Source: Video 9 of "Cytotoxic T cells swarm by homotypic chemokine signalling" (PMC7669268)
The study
The authors embed T cells in 3D collagen around a dense mass of cells and collagen (a "tumouroid"), film them live, and test how T cell populations move relative to targets and what signals are involved.

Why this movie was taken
It extends the assay to human T cells engineered with a chimeric antigen receptor (CAR) against EphA2, a protein overexpressed in glioblastoma. Green: CAR T cells dispersed in the surrounding collagen (CMFDA dye). Magenta: the central tumouroid, whose cells, including additional pre-embedded CAR T cells, carry Deep Red dye. Left ("Fibroblasts"): tumouroid with CAR T cells and EphA2-negative NIH/3T3 mouse fibroblasts (control). Right ("Glioblastoma"): tumouroid with CAR T cells and EphA2-expressing WK1 patient-derived glioblastoma cells. Whole wells were imaged by confocal microscopy as stitched tiles, every 5-6 min for about 14 h. Clock in h:min:s; scale bars 500 µm, drawn at different lengths in the two panels.

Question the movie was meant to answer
How are the surrounding CAR T cells distributed relative to the tumouroid over time, and does this depend on which cells it contains?

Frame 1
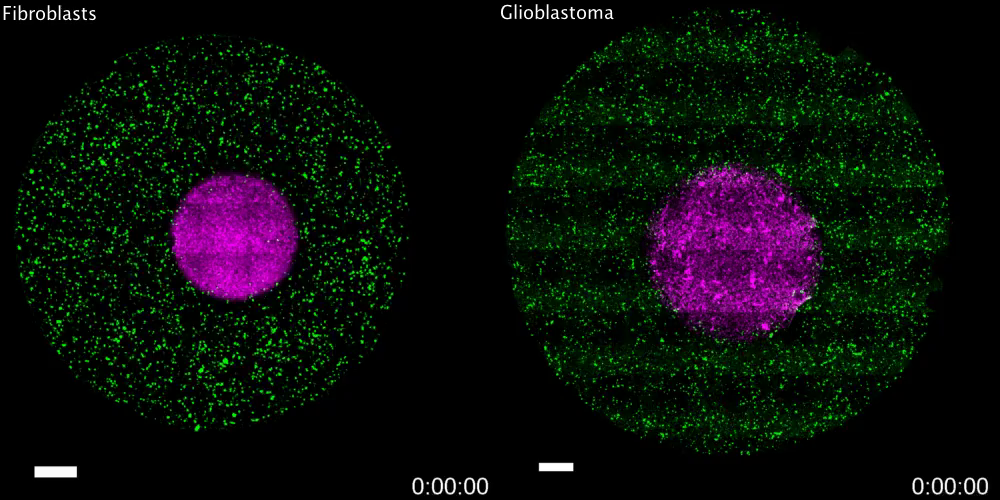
Human CAR T cells are dispersed through collagen around a dense tumouroid that also contains CAR T cells, so some effectors already touch potential targets while the rest must migrate to reach them. The CAR binds EphA2 directly, without peptide-MHC. In cytotoxic T cells generally, antigen engagement triggers killing and secretion of cytokines and chemokines such as CCL3 and CCL4, which can attract further T cells. Both tumouroids hold CAR T cells, but only the WK1 glioblastoma cells present EphA2, so the comparison asks whether target recognition inside the mass changes where the surrounding cells go. Random crawling alone would bring some to either border; recruitment should produce a sustained excess.

At the start, the CMFDA-labelled CAR T cells are scattered through both gels, with no continuous rim around either tumouroid. A few signals overlie the fibroblast mass, and small clusters touch one side of the glioblastoma mass; these probably reflect placement during embedding, or very early contact. The Deep Red-labelled fibroblasts form a compact, fairly uniform disc, whereas the glioblastoma mass is patchier and, by its scale bar, wider (roughly 2.5 versus 1.5 mm). Its larger border could intercept more cells by chance. The horizontal bands are tile shading, not bands of T cells.

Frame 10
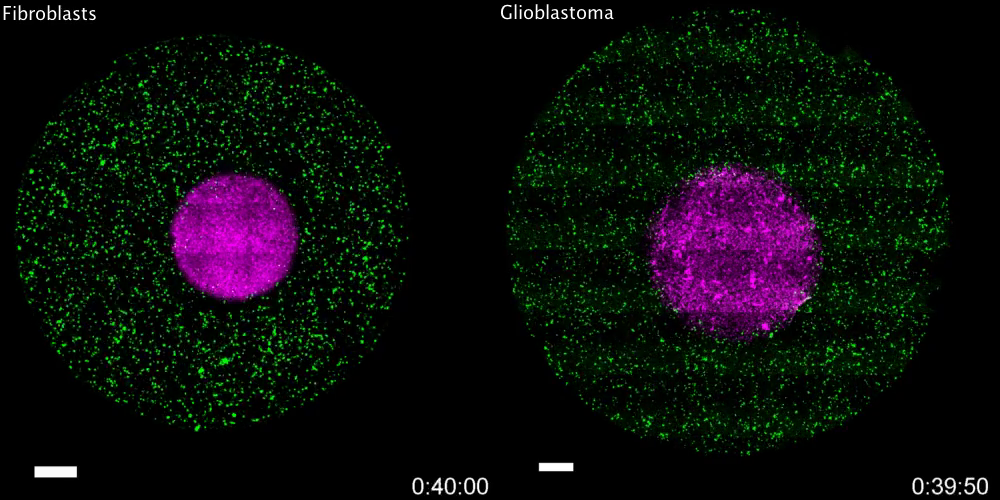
Over the first 40 minutes, the surrounding CAR T cells redistribute locally without building up at either tumouroid. The fine pattern of CMFDA-labelled cells changes between time points, consistent with cells crawling through collagen, although at this scale and sampling single cells cannot be followed reliably. Some larger clumps in the fibroblast well stay put and are probably aggregated or non-motile cells. T cells in collagen typically crawl at several µm per minute with frequent turns, so only cells already near a border could have reached it by now.

At the glioblastoma mass, the small edge clusters do not grow, and the most obvious one looks thinner. That favours initial placement over early recruitment. EphA2 recognition by the embedded CAR T cells may already be under way, but any attractant would still have to be made, secreted and spread through the gel. The absence of a difference this early therefore does not argue against recruitment.

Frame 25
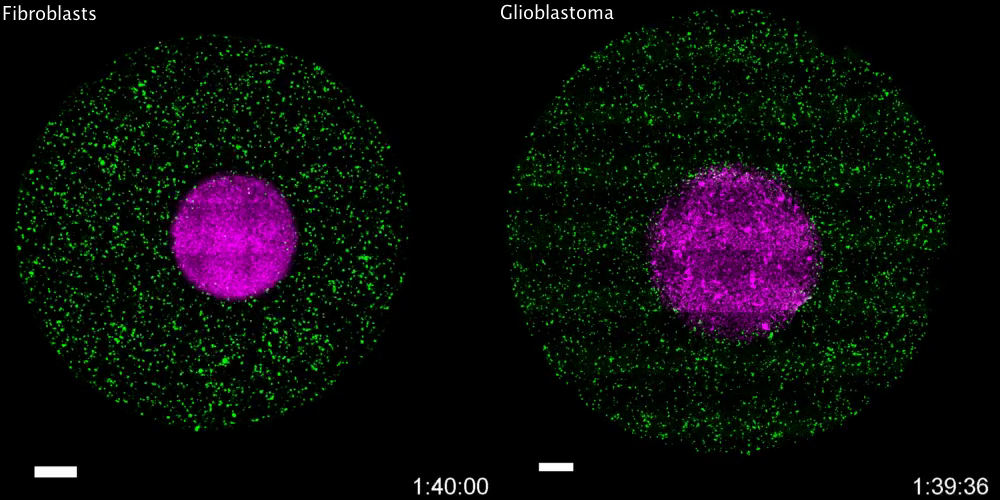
Between 0:40 and 1:40 the surrounding CAR T cells make a first small gain along the glioblastoma border. CMFDA signal in the 100 µm just outside this mass rises by about a tenth, all around the margin rather than in one cluster, while equal strips of outer gel and the fibroblast border do not rise. No rim is obvious by eye yet. Resolvable moves between neighbouring time points are only slightly biased toward the glioblastoma mass (about 54% inward in the second hour), so the arriving cells are still mainly exploring.

The population is mixed in motility. In both gels roughly 40% of CMFDA-labelled spots still have a counterpart within 20 µm an hour later, beyond chance, so a large minority pause or are stuck, well beyond the obvious clumps, while the rest move away. An early gain could come from neighbours that happen to touch EphA2 and stop. It could also be the start of attraction, if embedded CAR T cells already engaged with WK1 cells are releasing chemokine. The gel around the mass is not visibly depleted, so strong, well-wide attraction is unlikely so far.

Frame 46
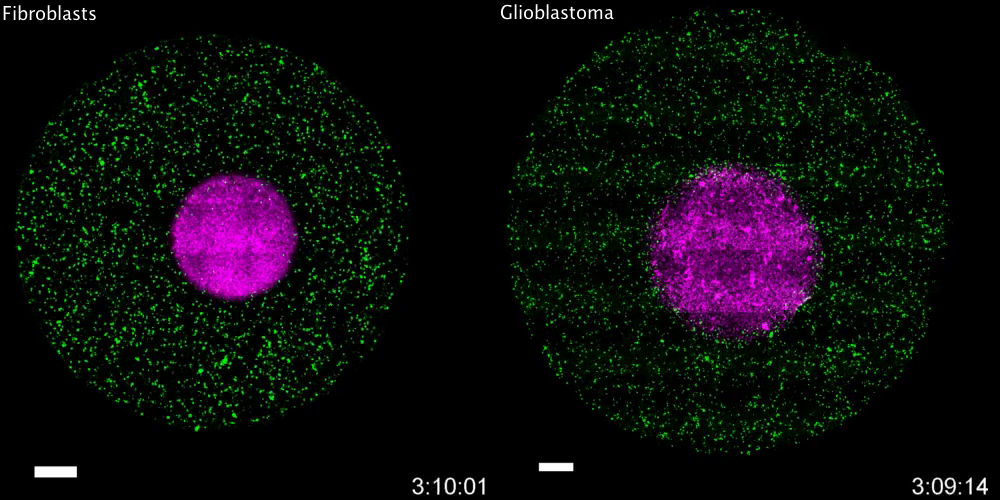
By about 3:10 the CAR T cells are gathering slowly at the glioblastoma border. CMFDA signal just outside the mass has risen by nearly a fifth since 1:40 and is now about 1.5 times that of the outer gel, with most of the margin sharing the gain; the outermost tumour zone rises by about a tenth. To the eye it is still a scatter of cells and small clusters. Resolvable moves in the surrounding gel now lean inward (about 57% within 200-700 µm of the mass), which capture on contact would not produce by itself. This suggests that some cells sense the mass before touching it.

A chemokine-sized protein moving freely through collagen (assumed about 100 µm² per second) could spread over a millimetre in three hours, so such a reach is physically possible. Whether engaged CAR T cells or the WK1 cells themselves release the cue is not shown.

The fibroblast border does the opposite: CMFDA signal in the 200 µm beside it falls slightly, and moves there are not biased inward. Cells over this EphA2-negative mass change position without forming a rim, so they probably touch it and move on, or pass above or below it.

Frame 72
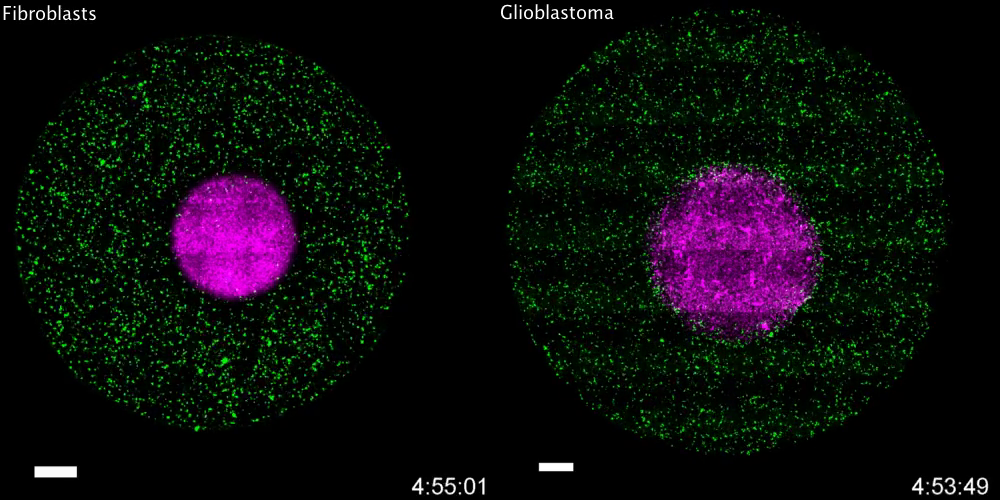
The CAR T cells are now collecting clearly at the glioblastoma border. CMFDA-labelled cells dot much more of the margin, along the top edge and both lower flanks, and their signal just outside the mass rises by about a quarter over this interval, to nearly twice the outer gel. The outer 200 µm of the tumour gains as much, so some arrivals are crossing the edge or lying over it. The whole margin gains, though the rim is still broken. The fibroblast border and margin lose T cells slightly over the same time, so random arrival is not enough to explain the gain.

Two processes probably act together. Moves between successive images lean toward the glioblastoma mass (about 56-61% inward within 200-700 µm), and a weaker lean reaches roughly a millimetre, while sideways moves are balanced. That fits an attractant spreading through the gel, perhaps chemokine from engaged CAR T cells. Contact can then hold the arrivals, because CARs that bind EphA2 can stop a T cell at its target. The lean is small at each step, so cells still wander on the way, and the outer gel is not visibly depleted.

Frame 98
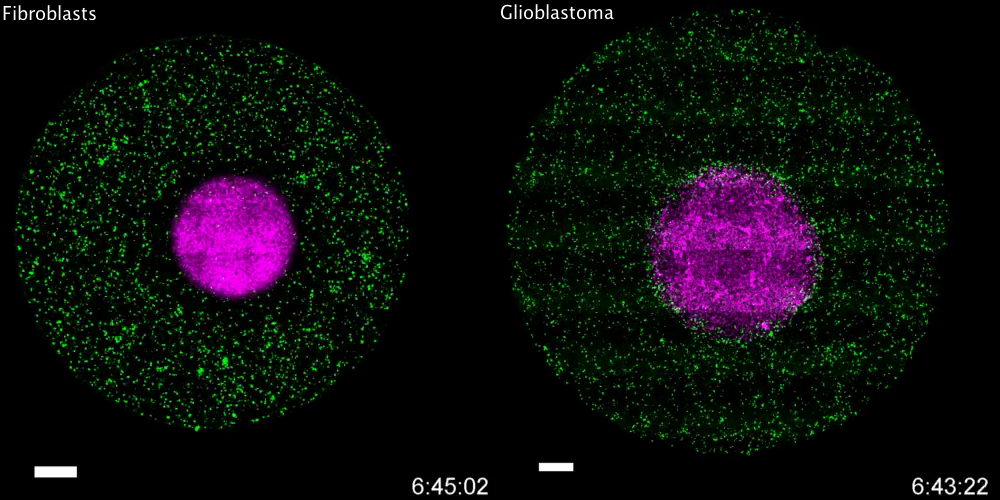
The CAR T cells keep accumulating at the glioblastoma border at a steady pace over these two hours. CMFDA signal just outside the mass rises by another 15%, to about 2.2 times the outer gel, and the outer 200 µm of the tumour gains more, over 20%. The rim remains uneven to the eye. The inward lean of cell movement is near its strongest (61-64% of resolvable moves within 200-700 µm), so arrivals are being steered as well as held. A self-amplifying chemokine signal is possible, with each arrival that meets EphA2 adding to it, but the gain is roughly linear rather than accelerating. The outer gel remains populated.

T cells around the fibroblasts keep rearranging, but gather no rim. The gel next to this mass has become sparse in T cells, the opposite of recruitment, and moves there lean very slightly outward. The mass also shrinks by roughly 2% in diameter. Fibroblasts are known to pull on and compact collagen, so contraction probably draws the border inward and leaves a T cell-poor zone that the control cells give no reason to fill.

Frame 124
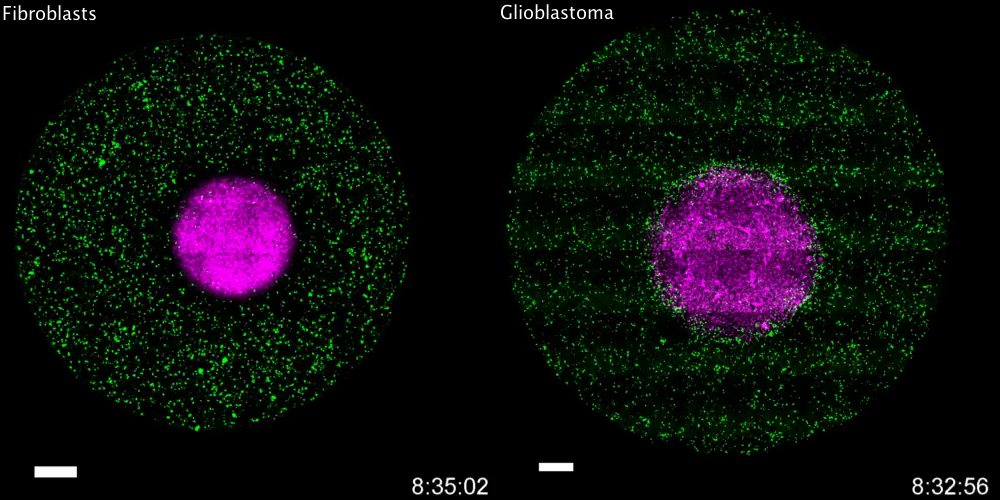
The CAR T cell rim around the glioblastoma mass keeps growing, and it is thickening inward. CMFDA signal just outside the mass rises by about 13% from 6:43, and by nearly a fifth in the outer 200 µm of the tumour, where T cell signal now matches or exceeds the outer gel. The rim is still uneven. Movement in the gel continues to lean inward (about 60% within 200-700 µm), while signals in the rim keep their positions over an hour better than those in the gel. Together these fit cells that are drawn in and then held, probably by EphA2 contact. The still-populated outer gel shows that the pull is gentle.

The fibroblast border gathers no comparable rim, and the T cell-poor zone beside it persists, although scattered T cells still overlie the mass. The mass narrows by perhaps another 2%, consistent with continued collagen contraction. Far from it, one loose T cell group has tightened into a compact clump while another has thinned. T cells here can therefore cluster without EphA2, so sustained enrichment along the glioblastoma border is better evidence of target recognition than any single clump.

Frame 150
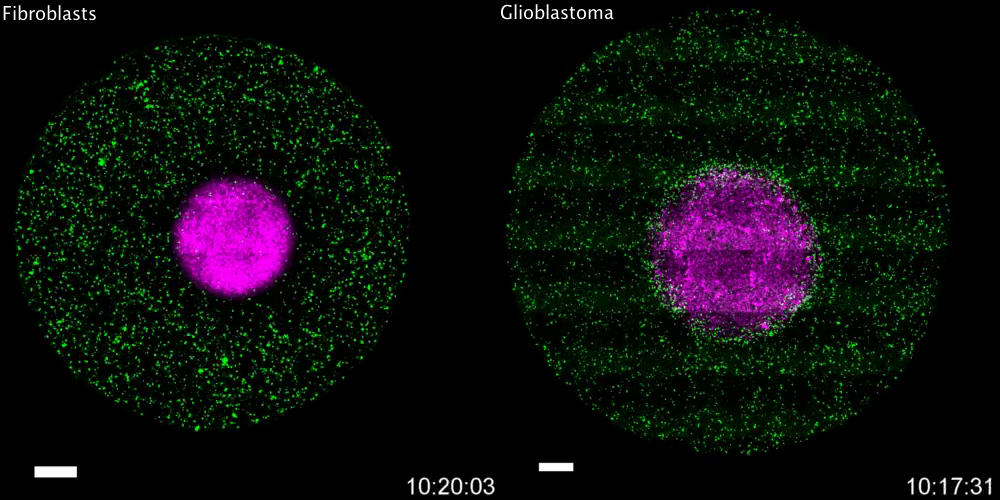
The CAR T cell rim around the glioblastoma mass is becoming continuous and extending into the tumour. CMFDA-labelled cells mark the top edge, both lower flanks and the underside. Growth just outside the mass is slowing (about 7% since 8:32), while the outer 200 µm of the tumour and its deeper part each gain nearly a fifth. Some of this may lie above or below the mass. Because the pre-embedded CAR T cells carry Deep Red, the gain should come from the surrounding population.

Capture of chance arrivals no longer seems sufficient. With the random turning assumed earlier, a border that held every arrival would draw mainly on cells within roughly 200 µm. The gain so far is about three times the T cell signal that band held at the start, yet the gel just beyond is not depleted. Cells must have been replaced from several hundred µm away, which fits the persistent inward lean of their movement.

T cells near the fibroblasts keep rearranging, with scattered cells over the mass but no rim, and the sparse zone persists. The mass narrows by a further 2% or so, so contraction continues at much the same rate.

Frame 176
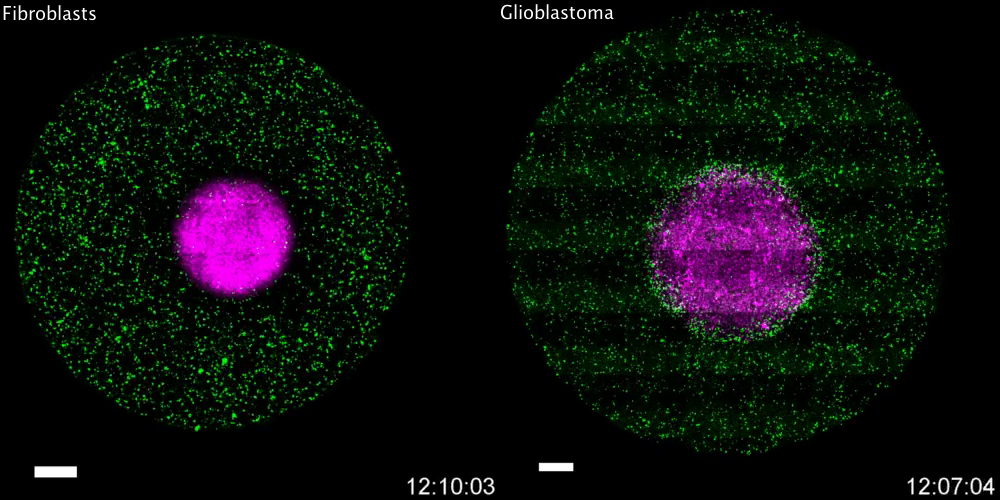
The surrounding CAR T cells keep concentrating at the glioblastoma mass, with growth now greatest on its inner side. CMFDA signal just outside the border rises by only about 7% since 10:17, but by about 12% in the outer 200 µm of the tumour and by a similar fraction toward the centre, which is still much emptier than the rim. A band of T cell signal at least as dense as the outer gel now reaches roughly 300 µm inside the edge. Cells that meet EphA2 on the first WK1 cells may pause there, then some detach and crawl deeper as the edge becomes crowded; dense packing would slow them. Cells above or below the mass, or dye taken up by tumour cells, could add to the interior signal. Movement in the gel still leans inward, though less than before (about 56%).

The fibroblast mass narrows by another 2% and gains no rim. T cells over it keep changing position, and the sparse zone persists. Moves nearby lean very slightly outward, so compacted collagen, a repellent cue or simply a lack of reasons to stay may keep it sparse; this is a guess. It also means the two borders may differ in access as well as in EphA2.

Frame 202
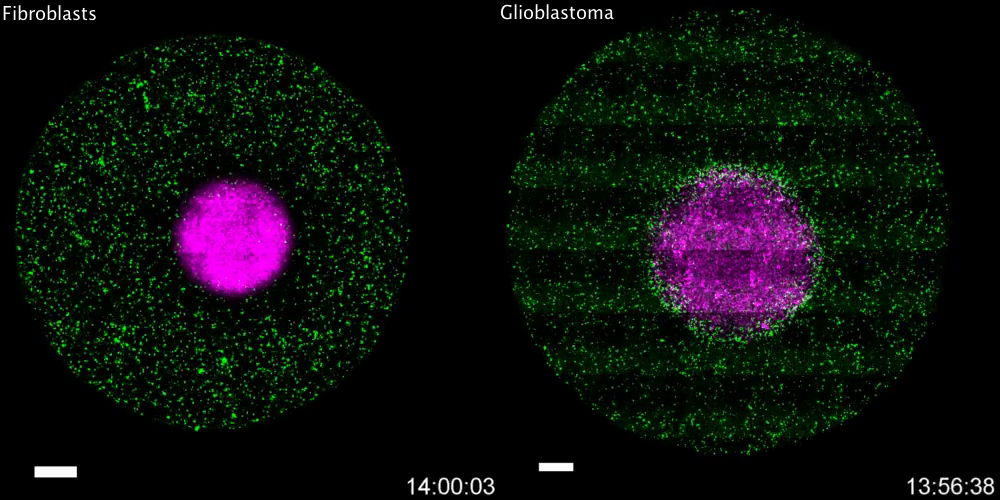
The CAR T cell rim around the glioblastoma mass has nearly stopped growing on its outer side (about 3% since 12:07), but T cell signal keeps rising inside, by about 8% in the outer 200 µm and about 15% deeper. The front of dense T cell signal has moved to roughly 400 µm inside the edge. Arrivals therefore probably still come in, and some cells pass inward as others join the rim, rather than the whole process having reached a plateau. Movement in the gel still leans toward the mass (about 57% inward). Deep Red signal near the edge is only slightly lower, which shrinkage, dye fading or cell loss could cause, so the movie shows accumulation but not killing.

T cells around the fibroblasts keep rearranging yet never build a rim, and the sparse zone remains as the mass shrinks by about another 1%. Across 14 hours, enrichment occurs only with the EphA2-bearing tumouroid, and inward-biased movement before contact occurs only there too. This supports target-dependent recruitment followed by retention. Single wells that differ in species, size and possibly matrix access cannot prove that EphA2 is the cause. Identifying the attractant would need chemokine receptor blockade.

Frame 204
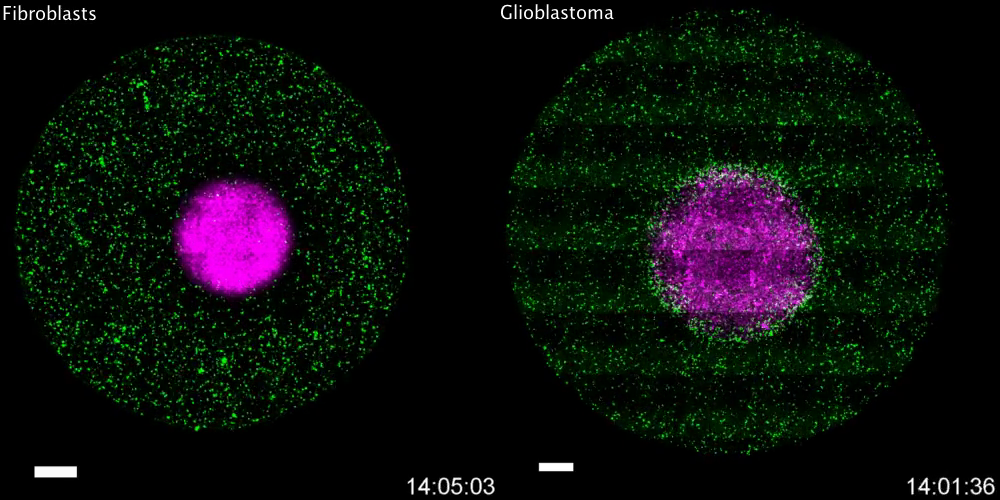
Neither T cell distribution visibly changes over these last five minutes. The CAR T cell rim still traces the glioblastoma border, and the fibroblast mass still has no rim and a T cell-poor surround. A cell crawling at the assumed 5 µm per minute would cover at most about 25 µm, so no measurable build-up is expected in this time.

Around the fibroblasts, the large clumps stay fixed while the fine pattern of CMFDA-labelled single cells shifts slightly. Many of these T cells are therefore probably still motile after 14 hours, although some of the flicker may come from cells moving in and out of focus or from noise. If so, general loss of motility is an unlikely reason for the missing rim, and the lack of EphA2 to hold or activate them remains the better explanation. The stable glioblastoma rim fits retained cells, but balanced exchange of arriving and departing cells would look the same without tracks.

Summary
Human CAR T cells crawl through collagen around a tumouroid that also contains CAR T cells. The CAR binds EphA2, present on WK1 glioblastoma cells but not on the control fibroblasts. At 0:00 the CMFDA-labelled cells are scattered in both gels, with only small clusters at the glioblastoma border. A small gain there is measurable by 1:40, when no rim is yet obvious. CMFDA signal just outside the mass then rises steadily, to about 1.5 times the outer gel at 3:10, 2.2 times at 6:43 and nearly 3 times by 12:07, when outer growth slows. From about 6:43 the accumulation also thickens inward, and at the end dense T cell signal reaches roughly 400 µm inside the edge. Meanwhile moves in the surrounding gel lean inward, from near 50% in the first hour to about 60-64% around 4-8 h within 200-700 µm of the mass, and more weakly out to about a millimetre. Rim signals also stay in place longer than those in the gel. This fits attraction followed by retention; engaged cells may secrete attractants such as CCL3 and CCL4, but the movie does not identify the cue. The fibroblasts never gain a rim. Their mass narrows by about 12% by 12:10, still slowly shrinking at the end, and the gel around it becomes T cell-poor.

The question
Surrounding CAR T cells become enriched around and within the margin of the glioblastoma tumouroid but not the fibroblast control, so their distribution does depend on which tumouroid is present. The contrast is clearest between 0:00 and 12:10 or 14:05; it is measurable by 3:10 and plain by 6:45. By the end the gain equals about four times the T cell signal originally within 200 µm of the border, without local depletion, so cells must have come from farther away. Together with the inward lean, this makes chance arrival and capture alone unlikely. It answers the cause only partly: there is one well per condition, and the tumouroids differ in species, size and perhaps matrix as well as EphA2. The source of the attraction and any killing are not shown.

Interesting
1. The T cell-poor zone around the fibroblasts is slight at 0:00 and broader by 12:10–14:05. It reaches several hundred µm, while the border retreats only about 90 µm, and slow-moving signals in the gel shift inward by less than 20 µm, so contraction alone is unlikely to explain it. Nearby moves lean very slightly outward (about 53%). A repellent, compacted collagen or cells leaving the focal plane could contribute. Confidence: moderate for the zone, low for cause. Test: collagen imaging, full-depth stacks, and fibroblasts without T cells or with myosin inhibited.

2. The CAR T cells build up first at the glioblastoma edge and then deeper, although the centre stays the emptiest part. They may pause at the first EphA2 they meet and pass inward as the edge fills. Cells above or below the mass, or dye passed to tumour cells, could mimic part of this. Confidence: moderate for the pattern, low for cause. Test: cleared sections, and EphA2-knockout WK1 cells.

3. Deep Red signal in the outermost 100 µm of the glioblastoma mass falls by about a fifth between 3:10 and 14:00, but by only about 4% in the centre, just where T cells gather. The edge may be shrinking (diameter down about 4% in all) or losing cells; attenuation by overlying cells is possible. Confidence: low to moderate. Test: a death reporter, separate labels for WK1 and embedded T cells, and tumouroids without CAR T cells.

